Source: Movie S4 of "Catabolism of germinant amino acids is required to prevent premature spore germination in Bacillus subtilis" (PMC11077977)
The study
The authors use B. subtilis mutants to test how breakdown of amino acids that can also act as germinants relates to spore formation and spore stability. Ald (alanine dehydrogenase) starts alanine breakdown; GerA is the spore receptor that responds to alanine or valine.

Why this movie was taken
It is one of a set comparing strains with and without Ald, with and without GerA. This strain lacks both (the caption says only "Ger– Ald–"; the text indicates GerA). Cells were grown 24 h in S7 50 minimal sporulation medium, loaded into a CellASIC microfluidic plate with their own spent medium (flow for 8 h, then stopped), and imaged by phase contrast. Single panel, no fluorescent marker. Mature, dehydrated spores look bright; germinated, rehydrated spores look dark. Spores may be inside a mother cell or free. The methods state one image every 5 min for 56 h; the exact span of this file is unsure. No clock or scale bar is visible.

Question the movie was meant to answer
What happens over time to the spores of this double mutant, inside mother cells and free, in their spent medium?

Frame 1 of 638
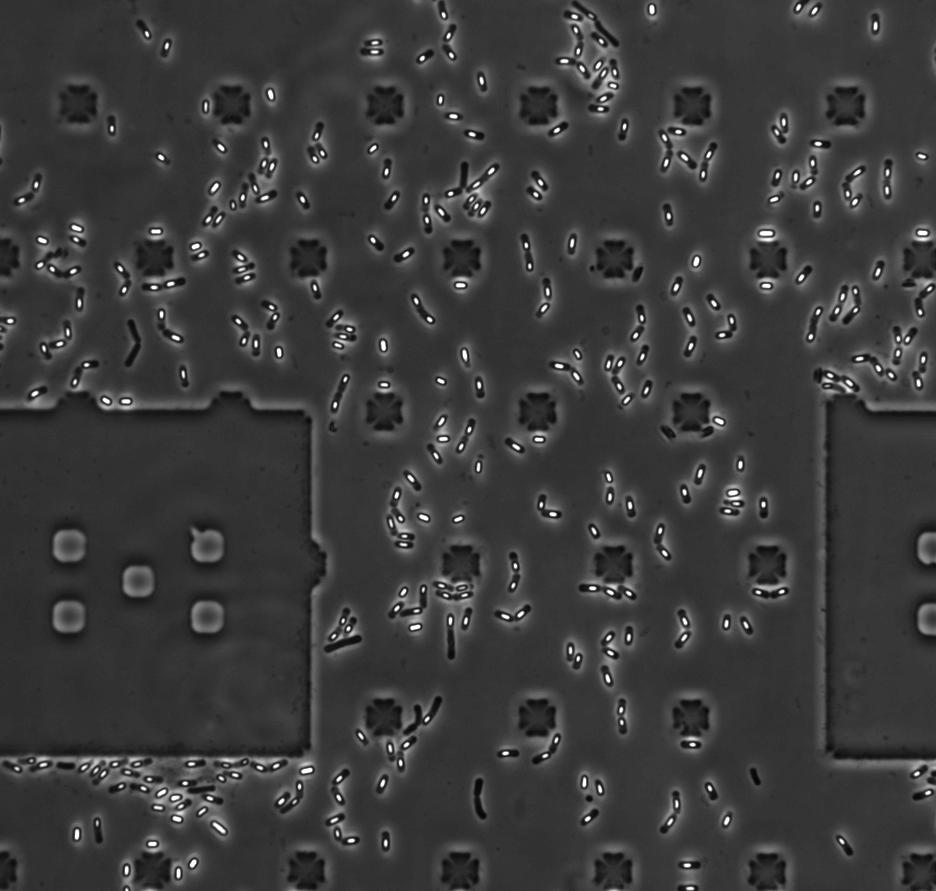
Most of this population has finished building spores, and many of those spores are still held inside the mother cells that made them. In *B. subtilis*, a starving cell divides asymmetrically, and the larger mother cell engulfs the smaller forespore, wraps it in cortex and coat, and finally lyses to free it. As the spore core loads calcium-dipicolinate and loses water, its refractive index rises, so it looks bright under phase contrast. Here most dark rods, single or joined end to end in short chains, carry one bright oval spore each, often nearer one pole. Other bright spores lie free with no mother-cell body around them, so lysis has already begun. A few rods have no bright spore; they may be non-sporulating cells, late sporulators or failures, and one frame cannot tell which.

Normally, GerA in the spore's inner membrane senses alanine or valine and triggers calcium-dipicolinate release, rehydration and darkening. Ald deaminates alanine to pyruvate and ammonia, so its loss probably leaves more alanine around developing and free spores. With GerA also missing, spores should be largely blind to that signal. The movie therefore tests whether they stay dormant and bright through mother-cell lysis and afterwards, or darken by a route that does not need GerA.

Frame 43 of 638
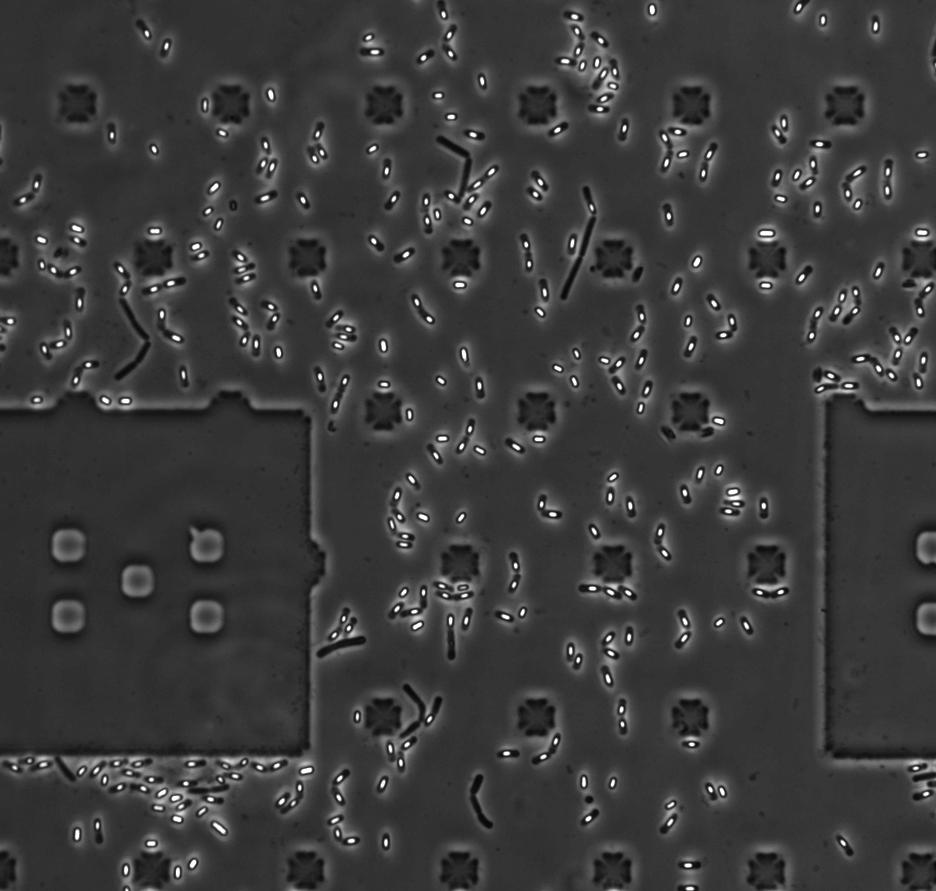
While nearly all spores stay dormant, a small minority of cells is growing. Several spore-free rods lengthen, some roughly doubling, and bend at their division joints as daughters stay linked; one growing chain drifts out of the upper cluster and keeps lengthening. At least these rods are vegetative cells, not late or failed sporulators. Other spore-free rods barely change. The growers are probably using leftover carbon and nitrogen in the spent medium, perhaps supplemented by material from lysed mother cells.

Meanwhile, mother cells keep lysing, one by one. Several dark bodies disappear from around their spores, yet the freed spores remain bright, so release itself does not cause germination here. This fits spores that cannot sense alanine through GerA, though it does not prove that cause.

Two small bodies differ. A free spore in the upper left starts dimmer than its neighbours and loses its refractility steadily until only a grey core inside a dark rim is left. Its core is probably leaking calcium-dipicolinate and taking up water, through slow spontaneous germination or damage. Near the bottom centre, a round, spore-sized body is already dark at the start and swells slightly while staying round; it is probably a spore that germinated before the movie began.

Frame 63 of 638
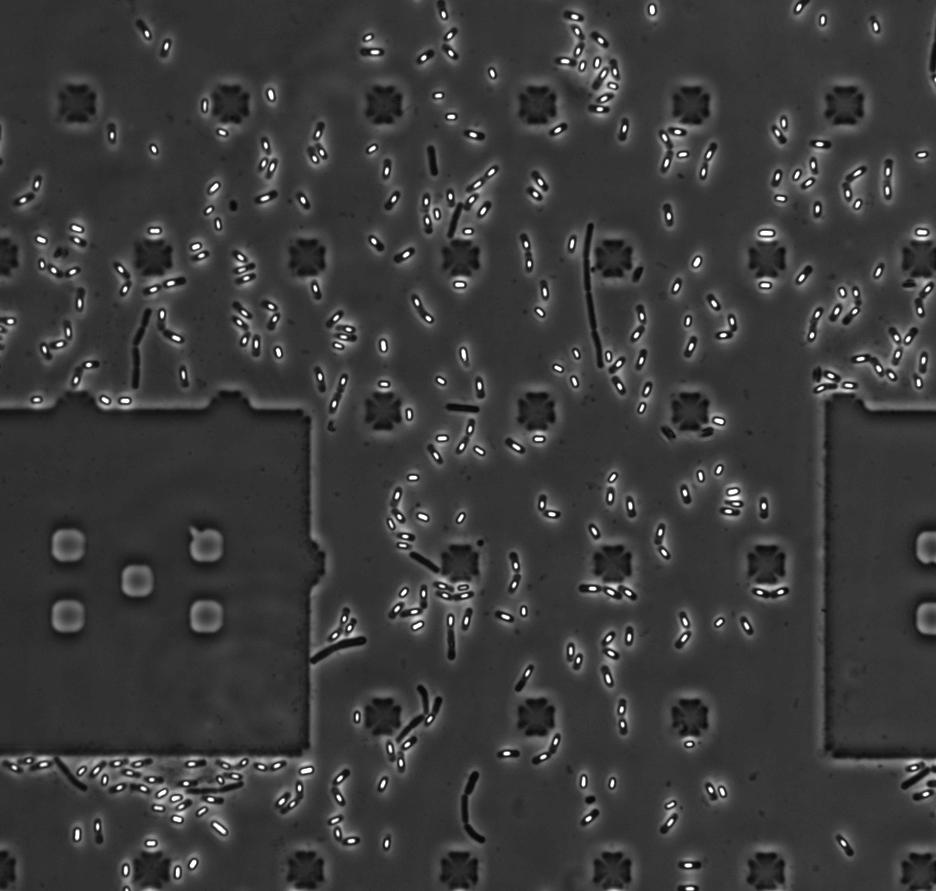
The growing minority is now dividing into separate cells. In the upper centre, a bent chain opens at its joints, splits into pairs and then single rods, and some of these drift away; wall hydrolases (autolysins) are probably cutting the shared septa. The left chain also loses part of itself. The spent-medium flow probably carries off freed cells, so remaining rods undercount growth.

Another chain stays linked and lengthens by roughly half, after shedding a spore-bearing mother cell from its end. If they were sisters, one lineage took both fates: one cell sporulated while its neighbour kept the capacity to grow.

Mother cells continue to lyse singly, for example near the top centre, and their freed spores stay bright. Nutrients that support growth are therefore not triggering general germination, consistent with loss of GerA.

The fading spore in the upper left now turns wholly dark in a late, quick step, as expected when the core finishes rehydrating, but no rod emerges from it. The round dark body near the bottom centre does the opposite: it begins to stretch from a sphere into a short oval, which is how a germinated spore starts outgrowth. The same medium can thus feed outgrowth once dormancy has already been broken.

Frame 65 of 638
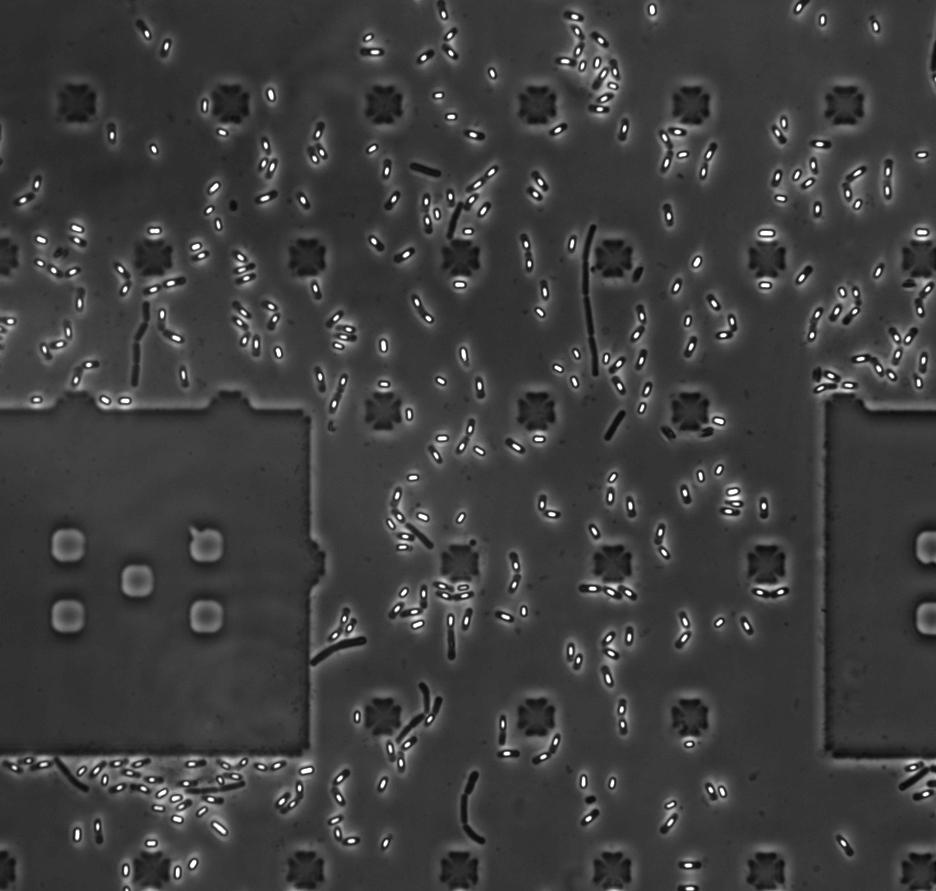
The growing minority keeps elongating and separating while the spores stay dormant. The chain at left lengthens slightly and bends at another joint, so that its end cell now stands at an angle to its neighbour. The septum there was probably already complete, with autolysins now loosening the wall between the sisters, though flow could also swing the cell on its joint. The long central chain also extends a little but remains linked, so growth and separation are not tightly coupled among these cells.

Several spore-free single rods appear in new places or orientations, while most spore-bearing cells stay put. Flow probably carries these separated daughters, though swimming cannot be excluded at this interval. Their arrival should not be read as outgrowth from spores.

I see no new spore darkening and no clear mother-cell lysis; the exceptional dark spore is unchanged. That is expected over so short an interval and adds little about GerA.

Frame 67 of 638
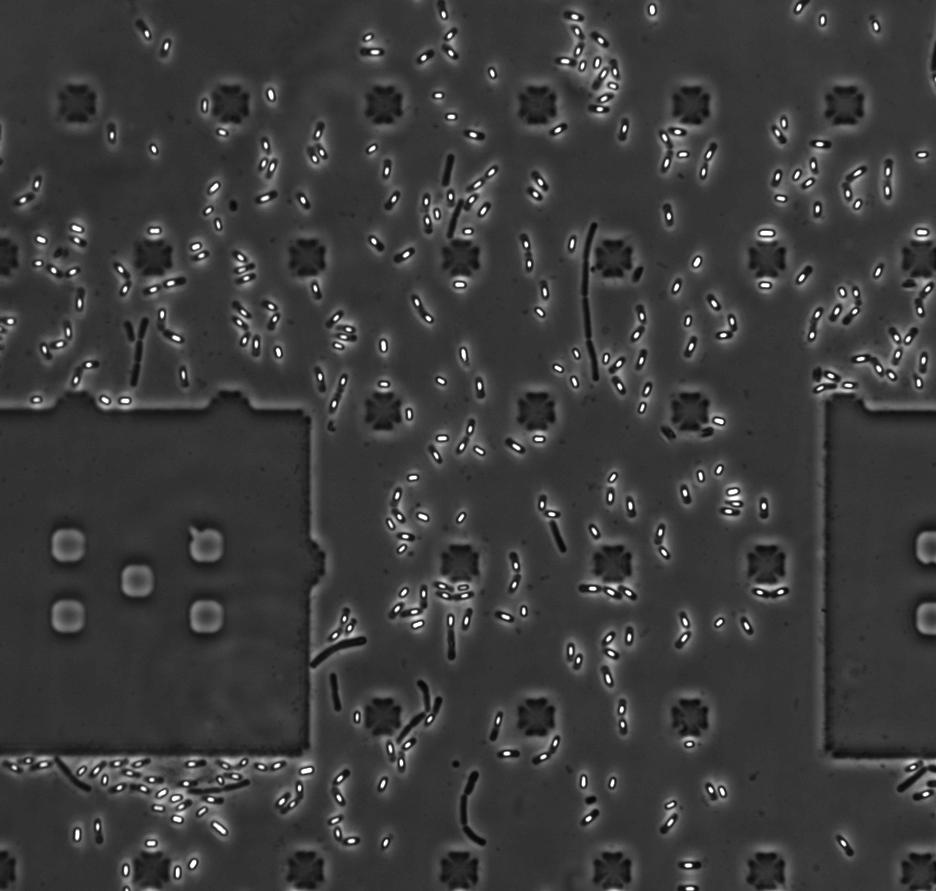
The left chain has now finished the separation it was starting. Its angled end cell has come free and lies beside its former neighbour, leaving three linked cells. The two are spread apart at their far ends, so the detached cell has slid alongside rather than simply folding on an intact hinge. This supports the idea that the septum was already complete and autolysins had weakened the shared wall; tension or flow could have supplied the final break. The long central chain lengthens only slightly and stays linked, so separation still varies among growing cells.

Beside the lower-centre pillar, a loose spore-bearing mother cell that has only recently drifted in pulls away from the mother cell it was touching, its bright spore intact. Mother cells as well as free rods can therefore be carried about without lysing, and cells that touch here need not be sisters. Spore-free single rods again change places, so their turnover is not a count of births.

I see no new spore darkening or clear lysis. The spores remain dormant close to actively growing cells, consistent with the loss of GerA.

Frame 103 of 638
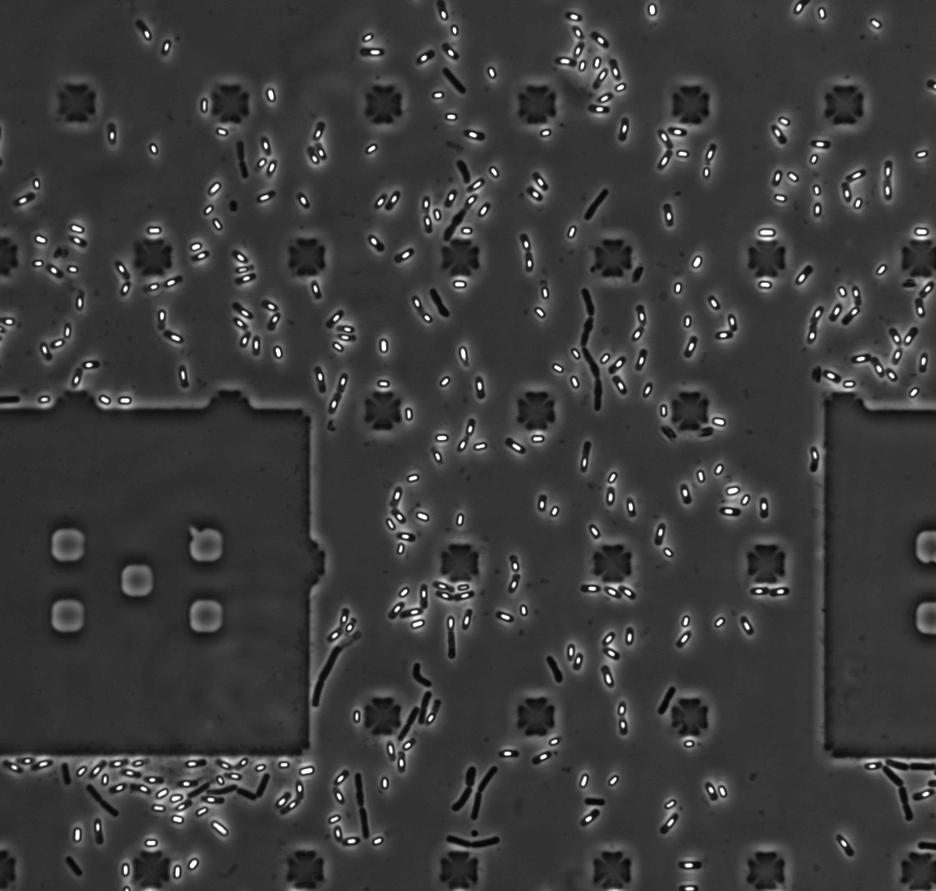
The growing minority has moved from chaining into repeated division and dispersal, while the spores remain dormant. The left chain breaks down to a single rod and then leaves the area. The lower-centre chain first bends sharply at a joint, then separates into shorter pieces, mostly linked pairs. The long central chain sheds its end cell, and the rest shifts downward and lodges among the spores, where it lengthens only modestly and kinks at several joints; a drifting pair briefly lines up with its end and leaves again, so that is no growth spurt. Autolysins probably open the older septa, with flow carrying daughters away and bringing others in.

One vegetative cell already dies: the end cell of the chain along the left wall fades to a pale remnant while its linked neighbours stay dark.

More mother cells lyse, including several right of centre, and their released spores stay bright even as growing rods drift past. That strengthens the case that neither release nor conditions supporting growth generally trigger germination here.

The established dark spore still shows no outgrowth. Near the bottom centre, however, the formerly round dark body roughly doubles in length into a rod. A cell that begins as a spore-sized sphere and elongates steadily is almost certainly a germinated spore growing out, although its darkening was not seen.

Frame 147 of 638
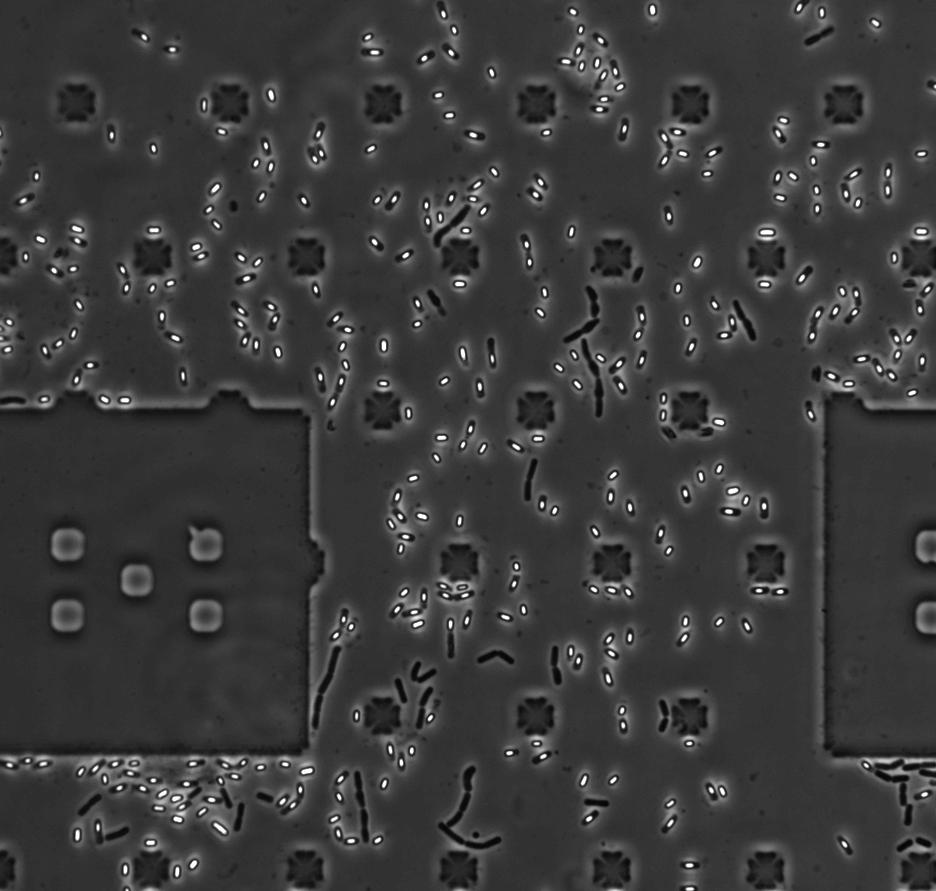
The growing minority is finishing cell cycles, while the spores beside it stay dormant. Beside the lower-centre pillar, a bent rod folds sharply at mid-length, and a neighbouring rod resolves into two short cells; each probably completed a septum whose wall then began to split. The long central chain first kinks, then its upper pair appears to break at that joint and settle at an angle, so even this persistent chain is coming apart. In the lower centre, two chains now touch end to end, more likely by drift than by growth.

Mother cells continue to lyse individually: several around the central pillars lose their dark bodies or leave faint remnants, and their spores remain bright. I see no convincing new darkening, which strengthens the case for stable dormancy without GerA.

The old dark spore remains inert. The rod growing out of the germinated spore near the bottom adds only about a quarter to its length here, after doubling over a similar time before. Growth is therefore already slowing, probably because usable nutrients are running low.

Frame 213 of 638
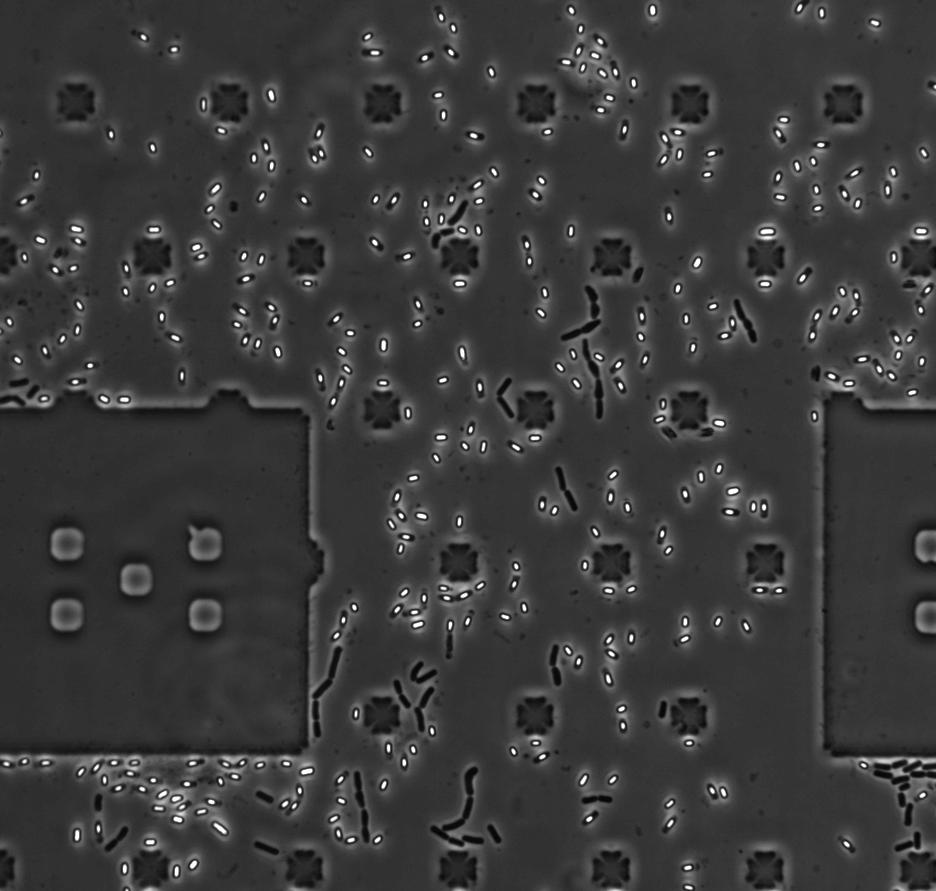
The growing minority has shifted from elongation toward finishing divisions it had already begun. The central chain barely lengthens, yet elsewhere existing rods are partitioned. Beside the upper-centre pillar, a long rod breaks into shorter cells. The left chain kinks and resolves into shorter segments, and the lower-centre chain splits again along its lower arm. Division with little new length suggests slowing growth, probably because usable nutrients are running down, though cells carried away could hide some growth. Linked pairs still change place, opening into V shapes, so some septa are complete while their outer wall still holds.

The cell that grew out of the germinated spore near the bottom centre lengthens by about another quarter and resolves into two linked daughters. This spore has therefore gone through outgrowth and a first division, so at least some spores of this strain can return to life.

Mother cells keep lysing, notably in the left cluster, where bodies vanish and only faint remnants remain around bright spores. I see no convincing new darkening, and the old dark spore has not grown out. Dormancy therefore persists as the spent medium becomes less supportive of growth.

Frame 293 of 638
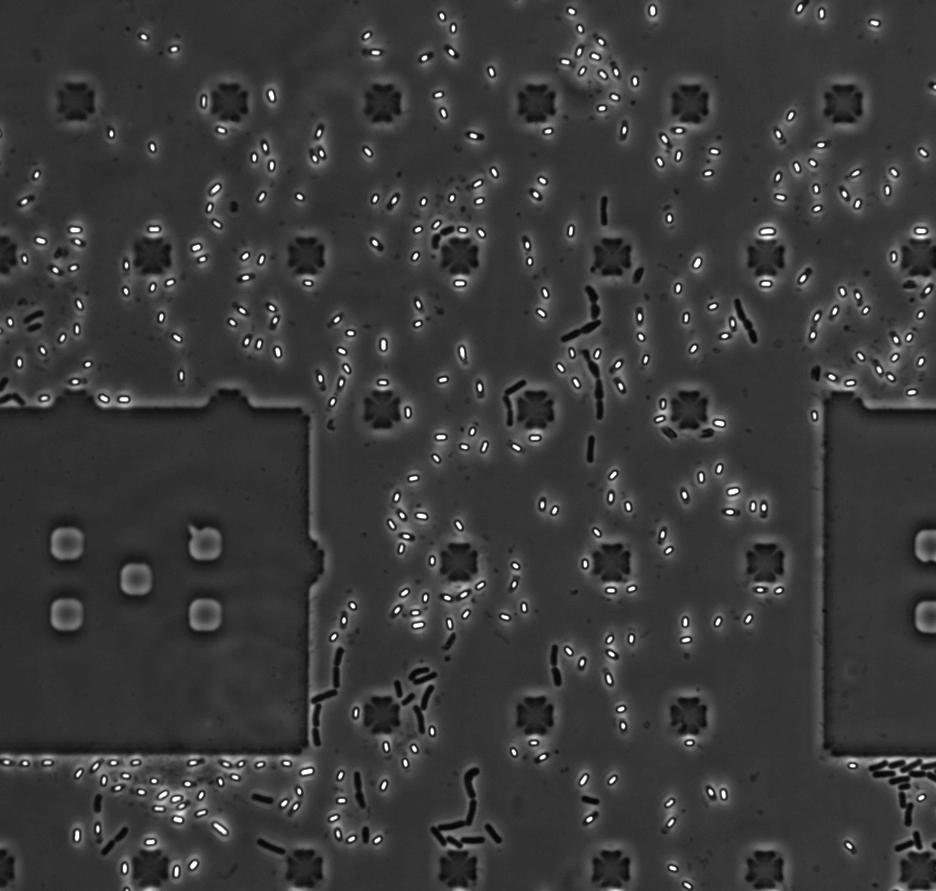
The vegetative minority is now mostly separating and starting to die rather than adding mass. The linked pair below the central chain comes apart early, and both daughters move off; one settles beneath the chain with no obvious lengthening. The two daughters of the germinated spore near the bottom centre also part: one leaves whole, probably carried off, while the other stays between the spores and gains only about a tenth in length. Along the left wall, a chain folds sharply at a joint. Autolysins can keep opening finished septa after growth slows, so this fits nutrient decline. The central chain hardly changes.

Two losses point to lysis. In the chain below the left wall, a cell disappears from between neighbours that hold their places, leaving a faint trace. Beside the upper-centre pillar, a thick spore-free rod collapses from one image to the next into dark fragments at the same spot. Starved cells with active autolysins could burst this way.

Most free spores remain bright, including those next to the collapsed rod, and I see no convincing new germination. Some mother cells also still enclose bright spores, so their lysis is far from synchronous. The old dark spore remains without outgrowth. Dormancy thus looks stable as growth wanes.

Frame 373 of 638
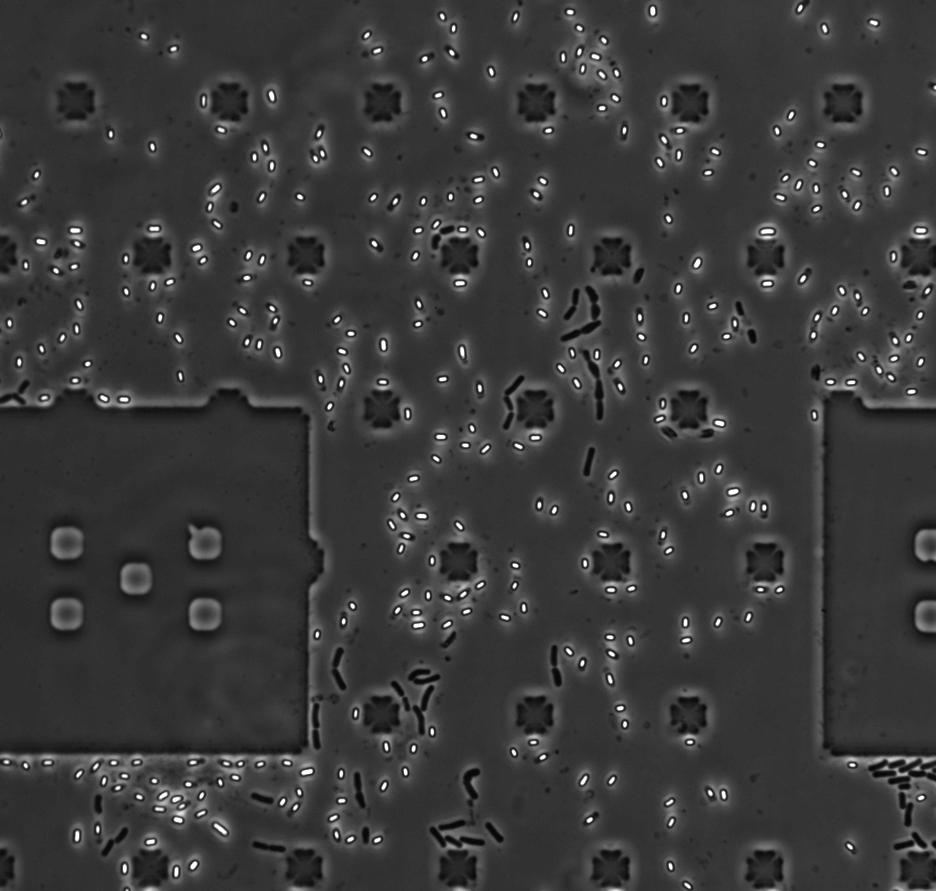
The vegetative minority is now losing cells as well as dividing. In the chain right of the upper-centre pillars, the middle of the row vanishes first while the cells on either side keep their places; those survivors then look short, and the upper one thins. A middle cell of the bottom-centre chain later pales in place to a thin remnant. The remaining daughter of the germinated spore, between its bright neighbours, does the same: it thins, greys and is reduced to a ghost, so that lineage ends here as far as I can follow it. Fading between stationary neighbours means contents leak out of the cell, so this is lysis and not drift, probably by autolysins in starving cells whose wall synthesis and membrane energy are failing.

Elsewhere division continues with little lengthening: the rod above the upper-centre pillar constricts into a linked pair and then leaves, and a similar pair appears beside the central chain, perhaps the same one. On any likely timing the pumped flow has already stopped, so residual drift or swimming must move these cells.

The spores remain bright, even beside the lysis sites. Any nutrients released there do not cause visible germination, consistent with loss of GerA.

